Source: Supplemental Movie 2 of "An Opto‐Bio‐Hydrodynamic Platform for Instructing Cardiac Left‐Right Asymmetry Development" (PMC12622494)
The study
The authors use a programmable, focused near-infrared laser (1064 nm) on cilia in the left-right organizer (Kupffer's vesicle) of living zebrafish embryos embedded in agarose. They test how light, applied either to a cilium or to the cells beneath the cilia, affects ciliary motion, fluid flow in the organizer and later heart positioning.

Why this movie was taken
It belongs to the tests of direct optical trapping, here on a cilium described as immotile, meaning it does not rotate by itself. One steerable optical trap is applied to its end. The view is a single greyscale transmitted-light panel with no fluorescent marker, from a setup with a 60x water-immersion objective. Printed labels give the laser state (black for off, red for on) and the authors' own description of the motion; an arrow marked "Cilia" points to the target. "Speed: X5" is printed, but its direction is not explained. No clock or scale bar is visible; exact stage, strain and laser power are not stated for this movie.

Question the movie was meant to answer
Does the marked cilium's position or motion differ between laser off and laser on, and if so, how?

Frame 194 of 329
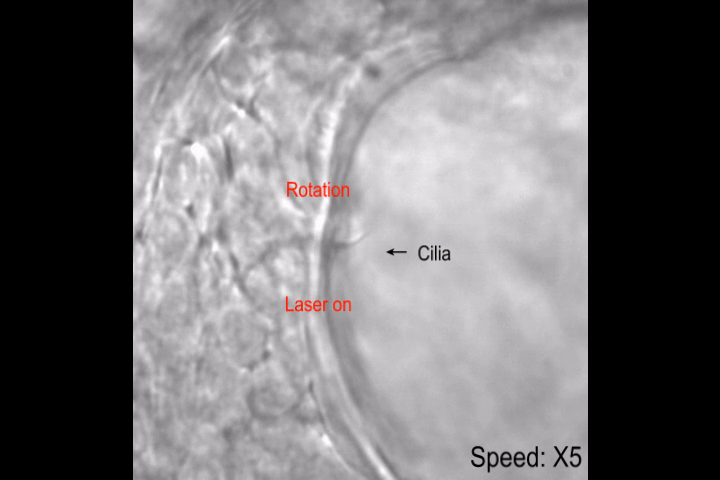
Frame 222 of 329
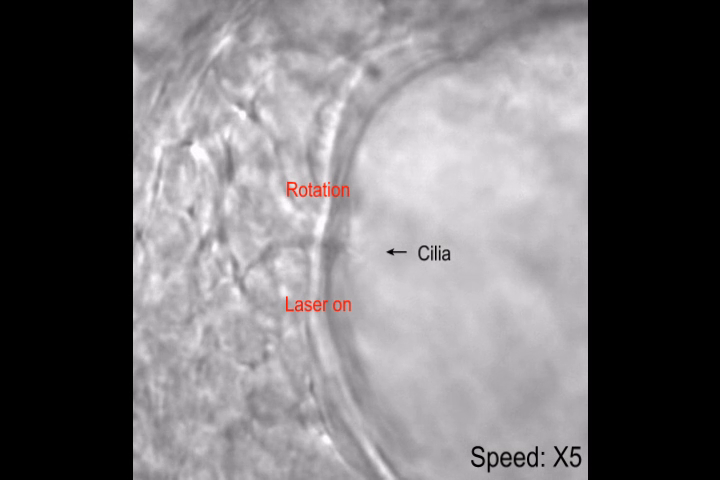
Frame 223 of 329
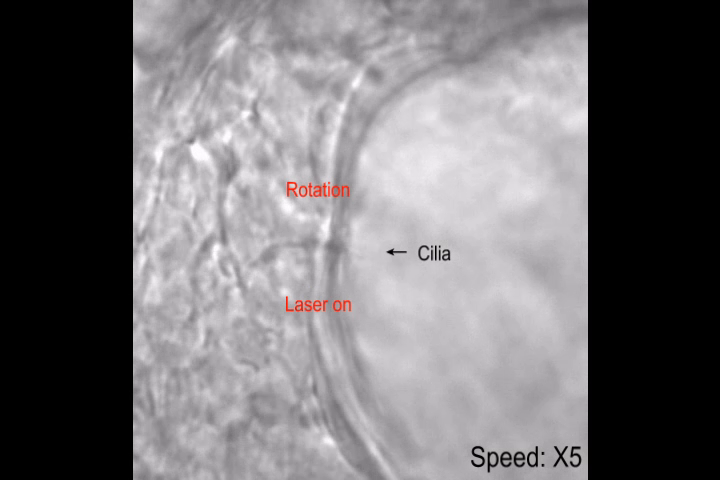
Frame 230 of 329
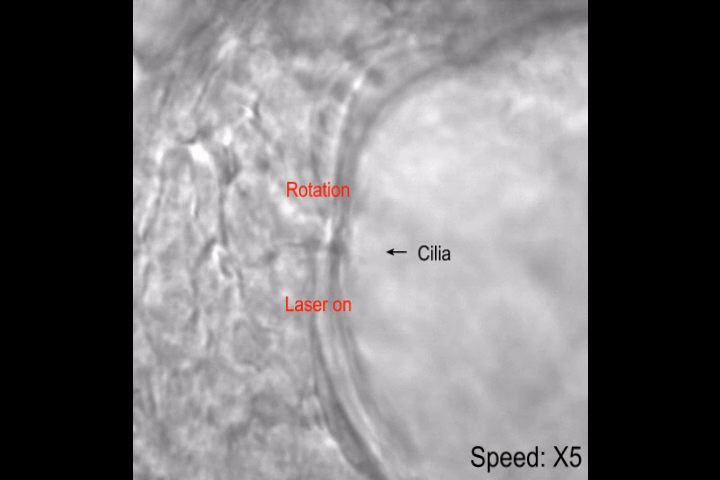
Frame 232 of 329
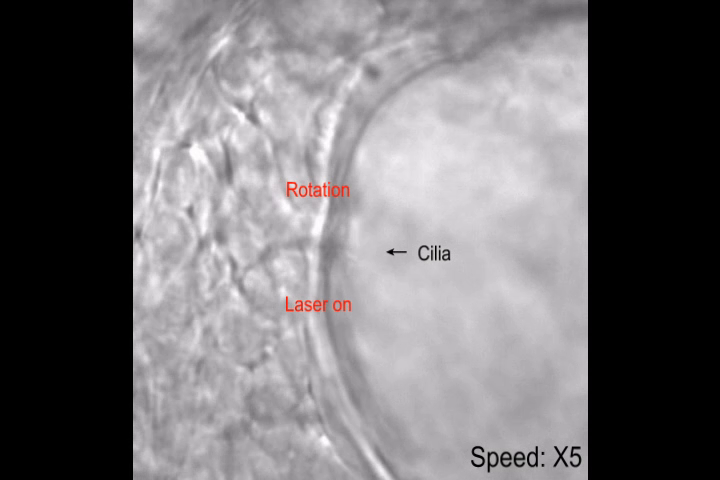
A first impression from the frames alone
A cilium described as immotile is carried past its resting pose and held beyond it. Seen: after a still laser-off baseline, the shaft leans about 30° toward the beaded epithelium. It then sweeps back through its resting direction and creeps to about 40° on the other side, while the wall is nearly still in the main sweeps. Established: a micrometre-scale filament in fluid is overdamped, so elastic recoil should stop at rest and not overshoot. Inference: something actively pulls the tip to both sides, most simply a steered trap. This is stronger evidence for external control than the first deflection alone. Late awakening of dynein motors is less likely at this slow pace, but the movie alone does not exclude it.

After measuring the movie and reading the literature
Laser drags a still cilium to both sides
In one movie, a hair-like cilium that was still before the laser came on leaned to one side and later lay past its resting direction on the other, which matches the laser steering the authors describe and draw.

The cause cannot be tested in these pixels: the movie marks no trap position, has no beam log, no release in mid-swing and no mutant, and shows one cilium making one sweep. The claim is kept for that 1 of 1 cilium only.

Cilia in the zebrafish left-right organizer are anchored hairs, and some do not rotate. This one is still with the laser off: its shaft stays within a pixel over frames 66-84. After laser on it leans to about -35° and stays near there to about frame 194. It then returns; up to frame 222 the tissue shifts by 1.5 px or less while the shaft moves about 12. That much is seen.

The far side is less clean than the first reader described. From 213 to 222 the shaft breaks into dark and bright pieces with the tissue still, and after 231 it appears bright. I infer that it left the focal plane. Focus or stage jumps follow at 223, 231 and 234-235, and tracking fails at 219-234. Afterwards a bright line slopes from +28° at 235 to +42° at 261, some 30-35° past rest and still creeping.

Whether that line is the same cilium is the weak point. A new test found no such line at 102-222, including an earlier focus excursion, but it was inconclusive for the laser-off frames and the exact later focus was not available for comparison. The line also vanishes when focus shifts back at 262-264. Kymograph continuity favours one cilium; I give about 10% to a second cilium or fringe.

If it is the same cilium, a pull from outside is the simple reading, since a trapped cilium is treated as overdamped and should not coast past rest. Awakened motors would have to make one slow, pausing arc, unlike the motile example at about 2.6 turns per second.

The paper already reports this. Its text says the cilium moved synchronously with the beam on its end, and Fig 2f5 draws the cilium and trap below rest with earlier poses above. Those are drawn poses, not measured ones. What this check adds is the angles and the focus caveat. The printed word 'Rotation' is only partly borne out: the clear frames show one arc, not repeated turns.

None of three other movies opened repeats the manipulation. Optical bending of single organizer cilia was already known. The finding is real in outline, reasonably interpreted, and already in the source paper.

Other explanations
1. The pale line is another cilium or an optical fringe brought out by refocus. For: it is clear only at the focus of 235-261, disappears at 262-264 and is weak at 231-233. Against: no such line at 102-222 (score -0.4 to -3.3), including the earlier focus excursion at 153-158 (-1.5 to -2.2), though that excursion shifted tissue the opposite way from 235-261, so the exact focus was not tested; a bright segment begins at the same root at 219-222; position runs on in the kymographs; no dark cilium remains elsewhere. In the baseline the test was inconclusive (scores 1.3-4.5, rising to 4.5 at frame 84), probably because the search box takes in the bright fringe of the resting shaft. About 10%; it would remove the overshoot but not the first deflection.
2. Tissue or stage drift. Against: at most 1.5 px at 194-222, about 1° rotation. About 1% as the main cause, although it contributes several px after 223.
3. Dynein-driven motion awakened by light. For: S3-S4 are about light changing ciliary rotation. Against: one slow arc with long pauses, versus about 2.6 rev/s for the paper's motile example. About 1-2%, not excluded by pixels.
4. Flow or heating push. No flow was measured; needs reversal under constant laser-on. About 1%.
5. Elastic recoil alone. Against: an overdamped filament stops at rest (a check and established physics). Under 1%, unless the resting direction itself changed.

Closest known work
Nearest: PMC12622494 (source; passages and Fig 2f opened): same cilium, same movie, same two-sided trap steering. Left as new: only tracked angles and the focus and contrast caveat.
PMC7614964 (commentary; passages opened): reports that Katoh et al. and Djenoune et al. bent single left-right organizer cilia in mouse and zebrafish with optical tweezers, reading calcium and asymmetry. Same manipulation, other readout; the primary papers were not found or opened.
PMC7105448 (passages opened): trapped primary cilium tip treated as overdamped; cultured cells, thermal fluctuations, no steering.
PMC5608511 (abstract in search only): some zebrafish organizer cilia stay immotile although axonemes have dynein arms.

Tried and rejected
Free-polarity line fitting jumped to wall fringes; angles come from continuity tracking, which itself fails at 219-234. A test for the bright line at other times was inconclusive for the baseline, and also scores 4.8-6.5 in the blurred frames 223-230, so it is not specific there. Laplacian sharpness was unusable across 84/85 because printed labels change in the regions. Phase correlation on the lower wall gave an outlier of about -14 px in frames 228-230 and was not used there. Matching Fig 2f times to frames assumes 25 fps at x5: f5 falls near frame 266, but f3 looks earlier than nominal frame 126, so no weight is put on it. Movie S1 variance is confounded by labels and drift and is not used as a control.

